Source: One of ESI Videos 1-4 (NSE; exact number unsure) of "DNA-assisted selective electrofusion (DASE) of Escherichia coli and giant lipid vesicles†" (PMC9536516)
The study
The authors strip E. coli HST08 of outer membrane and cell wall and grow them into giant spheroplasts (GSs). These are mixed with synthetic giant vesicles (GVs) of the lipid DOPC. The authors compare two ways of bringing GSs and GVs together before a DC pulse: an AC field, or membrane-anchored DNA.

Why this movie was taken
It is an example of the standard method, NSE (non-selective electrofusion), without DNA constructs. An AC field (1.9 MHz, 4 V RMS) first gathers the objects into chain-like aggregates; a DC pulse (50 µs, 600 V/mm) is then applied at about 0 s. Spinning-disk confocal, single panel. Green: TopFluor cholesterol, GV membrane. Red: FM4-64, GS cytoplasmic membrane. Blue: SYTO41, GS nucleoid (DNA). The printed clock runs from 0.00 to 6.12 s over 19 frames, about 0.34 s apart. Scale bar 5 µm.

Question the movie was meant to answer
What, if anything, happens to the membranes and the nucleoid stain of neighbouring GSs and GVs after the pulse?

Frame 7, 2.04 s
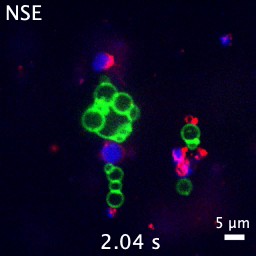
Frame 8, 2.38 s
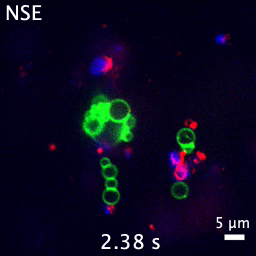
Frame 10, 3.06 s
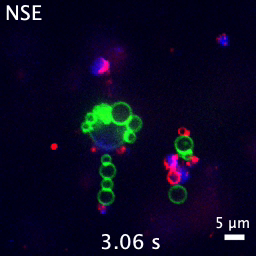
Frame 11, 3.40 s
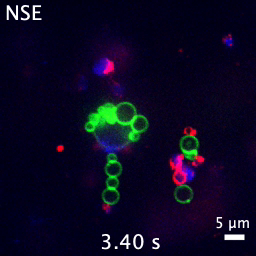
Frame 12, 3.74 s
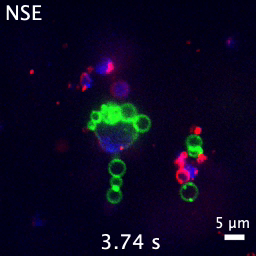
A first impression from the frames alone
SYTO41 almost vanishes at the moment of presumed fusion, then recovers for about a second. Frames: the main GS is filled with bright SYTO41 at 2.04 s. At 2.38 s only a faint haze remains at the base of the large GV, and the signal then grows through an arc (2.72 s) to a distinct crescent or patch (3.40-3.74 s). Expected: DNA passing through a fusion neck should be brightest and most local at entry, then dilute, so a dip followed by recovery runs the other way. Inference, three options. The nucleoid may have entered above or below the optical section and turned into it. SYTO41 may have come off DNA when GS ions and polyamines met the GV lumen, then rebound. Or the GS may have burst and a separate stained body moved in. The same vertical movement would explain why the wall arc is hazy at 2.38-2.72 s. The notes narrate the build-up but do not explain the dip.

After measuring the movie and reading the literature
DNA stain dips, then partly returns, after electrofusion
In one fusion event, the DNA-stain signal in the imaged slice falls to 30% of its start and then climbs to about 55%; the trough was absent in the three other events measured, and the likeliest but untested cause is that the stained DNA left the single imaged plane and turned back into it.

The test that would settle this, a z-stack, does not exist; what follows on cause is inference from one event.

The first reader saw the DNA stain of a giant spheroplast (GS) almost vanish as it fused with a giant vesicle (GV), then return. The pixels confirm a dip. Summed SYTO41 falls from 96k to 68k (frame 7) and 29k (frame 8), then climbs to a plateau near 53k: 30%, then 55%, of the start. An unmasked fixed window agrees. A separate cluster does not dim, no frames repeat, and green does not hide blue.

The trough is not general. It was absent in 3 of 3 other events measured: two NSE events fall over about 1.4 s with only a slight late rise, and a Z-DASE event shows no fall at the GS site.

A single confocal slice does not measure total stain. Conserved stain spread evenly in the merged volume would give about 0.68 of the starting section sum, so only the trough is far off. Meanwhile the aggregate turns: vesicles roll, beads at the fusion site blur and are replaced, another GS comes into focus, and the vesicle directly below shrinks and regrows in section in step with the dip. The simplest reading is that the dense nucleoid left the slice and returned. Against it, there is no raised halo at the trough, the next vesicle down does not shrink, and the neighbouring cluster stays sharp, so the turn must have been local.

A second reading has gained ground. In the main movie the upper lumen is near its final stain at once, while the basal crescent doubles later. In the Z-DASE event a patch also doubles inside the fused lumen while the rest of the field is steady. The nucleoid may enter or unfold late, but movement into the plane or overlap with a neighbouring GS is not excluded.

Dye unbinding is weakly supported: no trough elsewhere. However, the paper's Fig. S5 plots a SYTO41 peak that rises after fusion, so late brightening is not ruled out. Bursting fits poorly: the crescent grows in place and the wall gains a faint red outline, though the large loss of wall green is not fully explained.

The paper prints this event in Fig. 5, including the faint and brighter panels, but describes only spreading; Fig. 6 falls without rebound. The nearest outside work opened, PMC11873781, follows nucleoid expansion after lysis, without fusion. I judge the dip real in the slice, and most likely a one-plane sampling artefact.

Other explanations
1. Delayed entry or unfolding of the nucleoid in the plane (about 20%, raised; compatible with movement). For: crescent doubles after the dilute part has arrived and persists to 6.12 s; in Z-DASE other4 a patch in the fused lumen grows from 55 to about 117 (frames 7-13) while the rest of the field is steady. Against: other4 shows no trough (GS site 108-124, frames 6-10), it is crowded and overlap with a neighbouring GS is not excluded; in the main movie no GS body remains in view to hold the missing stain.
2. Dye unbinding and rebinding, or late stain brightening (about 10%, raised). For: a rebound is predicted; the paper's own Fig. S5 SYTO41 peak rises, about 0.55, 0.7, 1.0 at 0, 1.7, 3.4 s, and Fig. S4 slightly, about 0.33 to 0.4 after fusion; other10 and other11 creep up late (22k to 28k; 23k to 26k). Against: no sharp trough in 3 of 3 other events; GV lumen is sucrose, where lower salt should favour binding (inference).
3. GS burst with another stained body moving in (about 5%). Against: crescent grows in place; GV wall green falls 143 to about 30 and a faint red outline appears from frame 12, as in fusion. But that green loss is larger than simple lipid dilution would give (inference) and stays partly unexplained. Partial leakage is not excluded.
4. Compression, masking, repeats, sequential colour exposure (about 5%): checks in checks are negative; exposure order is not stated.

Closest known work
PMC9536516 (opened; source): same event at three times, plus plotted profiles of others; no dip described. Nearest outside paper opened: PMC11873781: B. subtilis spheroplasts lysed in microchambers; SYTOX Orange-stained DNA expands rapidly and reaches a stable size within minutes, imaged with z-planes. Same: a nucleoid released into a larger volume. Differs: detergent lysis, no fusion, no dip in the passages read. PMC4167692 (opened, a check, only a reference-list passage returned; abstract): AC alignment and DC electrofusion of HeLa cells with bead-carrying GUVs. PMC6463199 not opened. Left as new: only the unreported dip in one imaged slice of one event. Searches in checks showed no such report in titles and openings.

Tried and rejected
Whole-image dimming, repeated frames, masking by green, clipping: rejected. Halo as sign of displacement: not found. Stage-wide focus change: rejected for frames 8-12; the right cluster defocuses only from about frame 15, with the hybrid's sum flat. Section growth alone: not enough, since mean lower-lumen blue doubles. First chain-vesicle fit misfitted at frame 9 and was redone. Wall-tip positions in a check catch the chain below and were not used. other4 changes display level at frames 2 and 16; only frames 3-15 were compared.

